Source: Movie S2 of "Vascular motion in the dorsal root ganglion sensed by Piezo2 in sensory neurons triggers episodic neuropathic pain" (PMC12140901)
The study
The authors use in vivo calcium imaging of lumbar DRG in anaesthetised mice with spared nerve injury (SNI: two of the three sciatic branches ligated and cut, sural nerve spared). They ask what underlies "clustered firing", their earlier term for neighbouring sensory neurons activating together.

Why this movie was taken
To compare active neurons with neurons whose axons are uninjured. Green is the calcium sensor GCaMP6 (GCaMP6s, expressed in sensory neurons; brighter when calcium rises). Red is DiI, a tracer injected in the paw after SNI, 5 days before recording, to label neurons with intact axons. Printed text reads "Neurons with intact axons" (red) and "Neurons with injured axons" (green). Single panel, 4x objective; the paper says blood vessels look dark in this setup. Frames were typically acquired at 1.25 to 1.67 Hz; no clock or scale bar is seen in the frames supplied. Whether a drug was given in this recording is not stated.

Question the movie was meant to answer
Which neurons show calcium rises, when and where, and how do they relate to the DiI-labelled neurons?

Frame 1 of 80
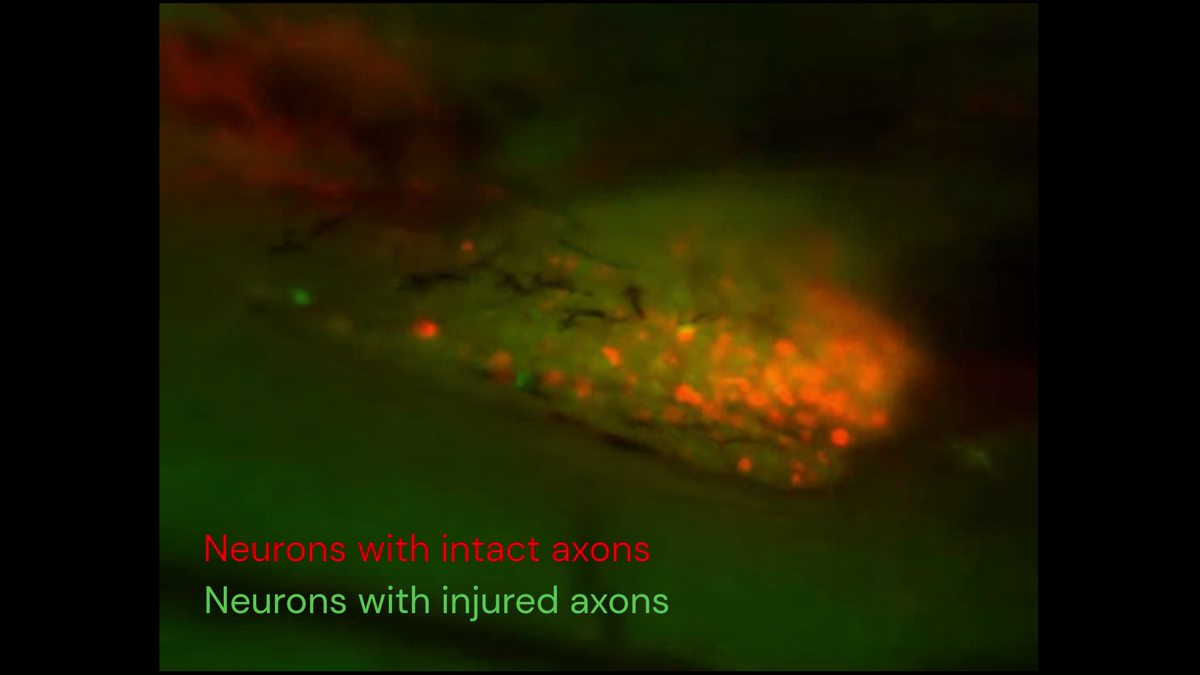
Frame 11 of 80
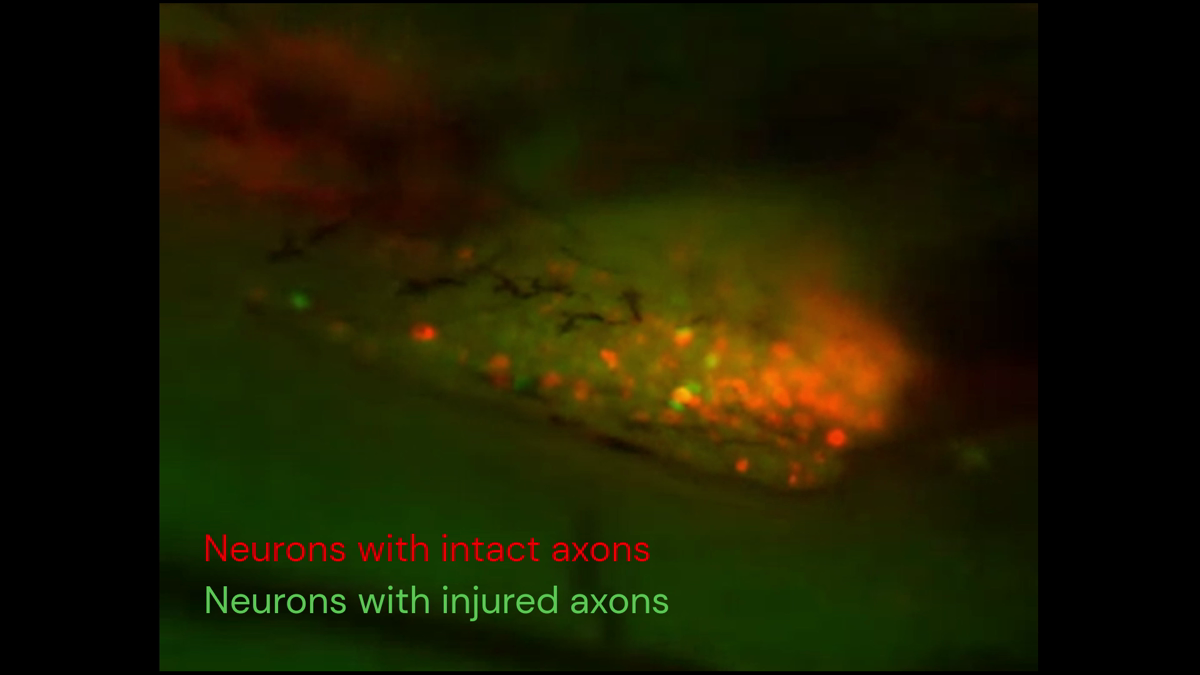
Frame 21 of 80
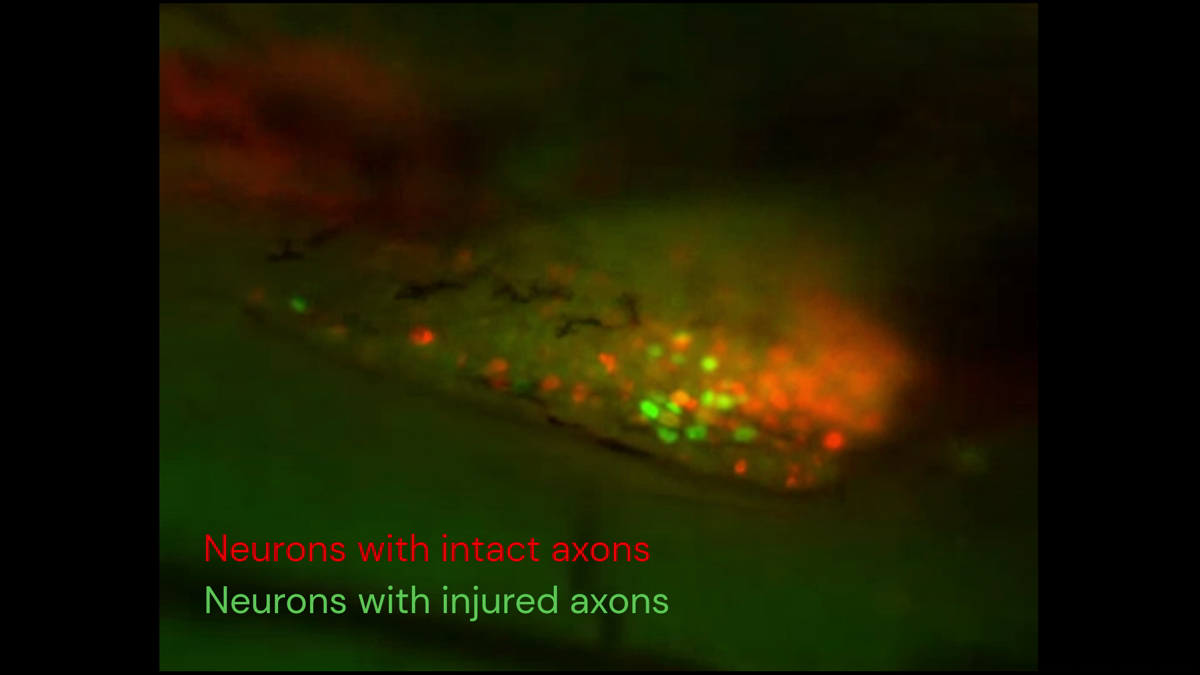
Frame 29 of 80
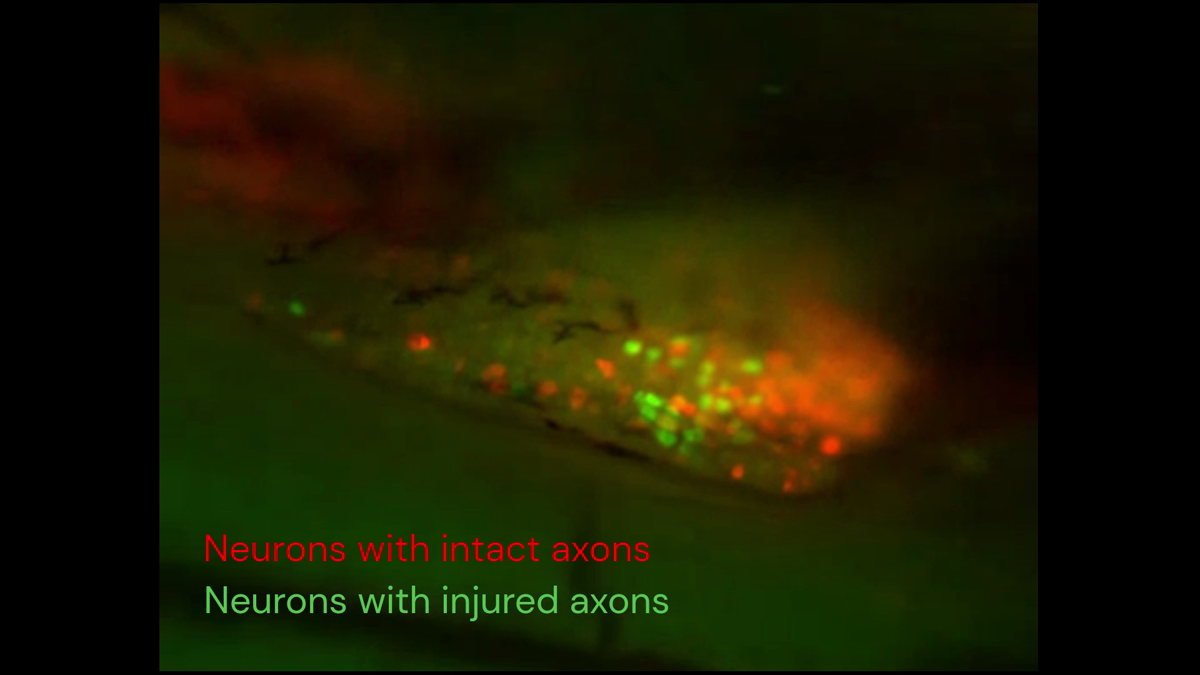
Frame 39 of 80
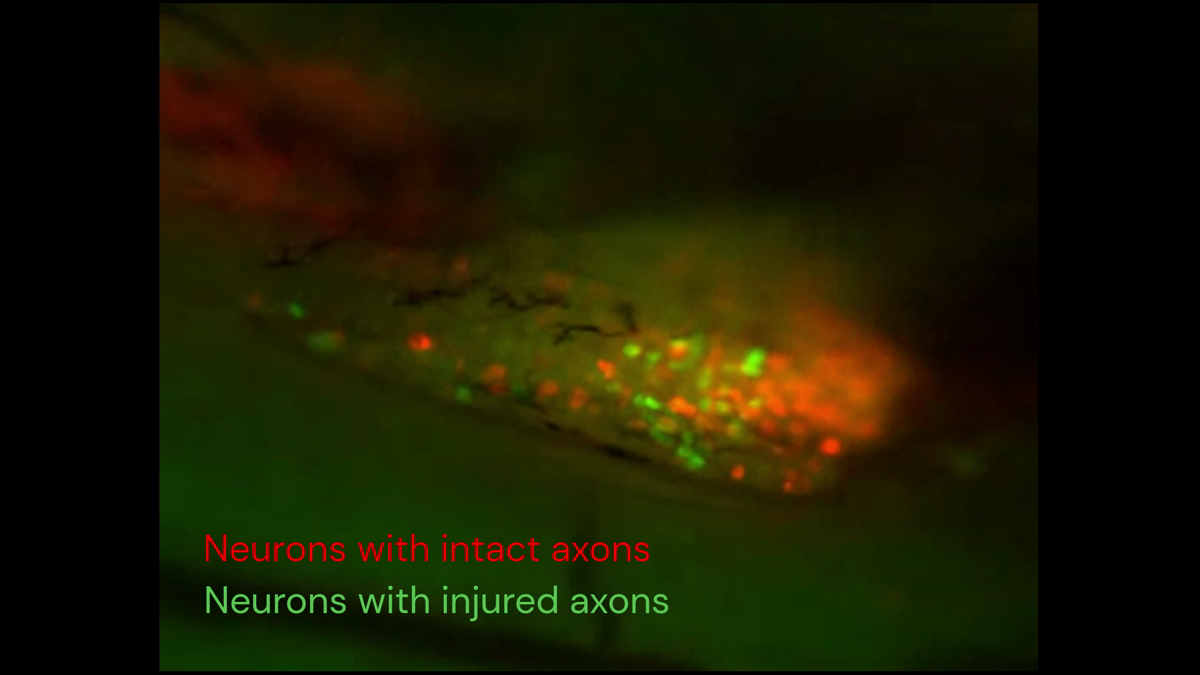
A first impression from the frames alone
Clustered firing builds as a slow, cell-skipping relay with turnover and not as one synchronous burst. Frames: recruitment starts from one soma and takes tens of frames. Farther cells tend to start later, earlier members fade while new ones rise, and many cells between active ones stay quiet. Inference: this suits a diffusible or glial signal acting on unequally excitable neurons better than fast electrical coupling. Independent ectopic bursts with random latencies could give a weaker form of the same pattern.

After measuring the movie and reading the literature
Neuron clusters switch on from a focus outward
In four of four measurable clusters, from four movies of nerve-injured mouse ganglia, sensory neurons did not switch on together: neurons farther from the first active one tended to start later, in a loose order and for a reason the movies do not show.

What could not be tested comes first: nothing in these movies identifies what carries the activity from cell to cell. There was no drug block with timing, no glial or voltage sensor, and I did not measure the vessels.

In mice with a partly cut sciatic nerve, neighbouring sensory neurons of the dorsal root ganglion light up in 'clustered firing', which the authors link to spontaneous pain and describe as simultaneous. The first reader saw a slow build-up in this movie, and the pixels agree. After registering drift and allowing for repeated frames, I timed 32 cells. They start between frames 3 and 41, and cells farther from the first start later: rank correlation 0.70, against about -0.37 to 0.36 when onsets are shuffled. Removing near cells that could be lit by spilled light weakens it to 0.56, or 0.42 with picture shape corrected. Turnover is real but mostly late: 13 of 32 had fallen below half by frame 43, only 1 by frame 21.

Three other clusters could be timed, in S4, S7 and S8, and all three show the same order (0.78, 0.88, 0.63; seen). That is 4 of 4 timed events, all in nerve-injured mice and all chosen because a cluster was visible. S3 has too few cells. In uninjured S9 I saw no cluster, but my detector failed there, so injury dependence is not shown by me.

Several measurements limit the reading. A quarter of pairs are out of order. Nearest neighbours are no more alike in timing than chance, which speaks against a strict relay. In S2 the first cell is also the centre, so 'from one cell' and 'from the centre' cannot be separated; only S7 clearly favours the first cell. Linear and diffusive distance laws fit equally well. Cell skipping is weakly tested, because the silent cells I counted were mostly DiI-labelled intact neurons.

Random independent bursts are unlikely, and direct electrical transmission is too fast to set the pace. A slowly growing influence meeting unequally excitable neurons fits best, whether chemical, glial or mechanical. The source paper's vessel-poking and Piezo2 experiments favour a vascular trigger, which need not explain the spread.

The paper plots staggered traces (Figs 2D, 5D) and a still from this movie (Fig S1), but in what I read does not relate timing to position. The authors' earlier paper could not be opened, so novelty is provisional. The decisive test is to map onset against distance with vessels imaged, with and without purinergic, gap-junction and Piezo2 block.

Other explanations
The probabilities of 1-3 are for the carrier and can overlap with the general form.

1. Spreading mechanical/vascular strain sensed by Piezo2 (about 35%). For: source paper's causal experiments; S2 tissue moves while cells are recruited. Against: little bulk movement in S7 and S8. Vessels not measured.

2. Diffusible or satellite-glial signal, the reader's view (about 35%). For: slow, outward, loose order. Against: nothing in these movies identifies it, and distance laws do not separate.

3. Soma-to-soma relay (about 15%). For: new cells nearer active ones than shuffled (p=0.001). Against: nearest-neighbour onsets no more alike than chance (p=0.145 and 0.37).

4. Independent ectopic bursts with random latency (under 5%). Against: shuffling onsets rarely or never gives the order in 4 of 4 events.

5. Fast electrical coupling as the pacing step (under 5%). Against: onset differences of up to 38 movie frames. Millisecond coupling within small groups is untested.

6. Artefact (about 5%): drift, light spill, clipping, repeated frames. Survives registration and removal of near cells in S2, though weakened to 0.42-0.56; this removal was not repeated in S4, S7, S8. S7's core is clipped.

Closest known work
Nearest paper opened: PMC12140901 (source). Same: clusters, their staggered traces (Figs 2D, 5D) and a vessel/Piezo2 trigger. Left as new: timing tied to position, i.e. later onset farther from the first cell in 4 of 4 timed events.

Not opened, abstract openings only: PMC11024818 (satellite glial calcium in painful states; different cell type), PMC9330736 (BzATP activates glia and raises DRG neuron excitability; drug-evoked), PMC7148261 and PMC4064533 (soma-glia signalling by diffusible mediators or hemichannels; no clusters stated).

The authors' 2022 cluster-firing paper was not found in the search, and an id recalled for it, PMC8776619 (unverified), was not in the open collection. It may already describe the order; this is the main gap.

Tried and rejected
Low-amplitude early peaks along vessels (drift or fading) were dropped. Plane wave (p=0.74), distance-lag correlation (p=0.44) and nearest-neighbour similarity (p=0.145) found nothing, while the radial test on the same cells was strong. Linear versus squared-distance law not separable. The derivative detector failed on S7, the second S4 event and S9. S7 was redone with a threshold onset and a hand-set crop, so it is less independent of analysis choices; the others were not used quantitatively. Scale-bar reading in S3 was ambiguous, so no calibrated speed is claimed.

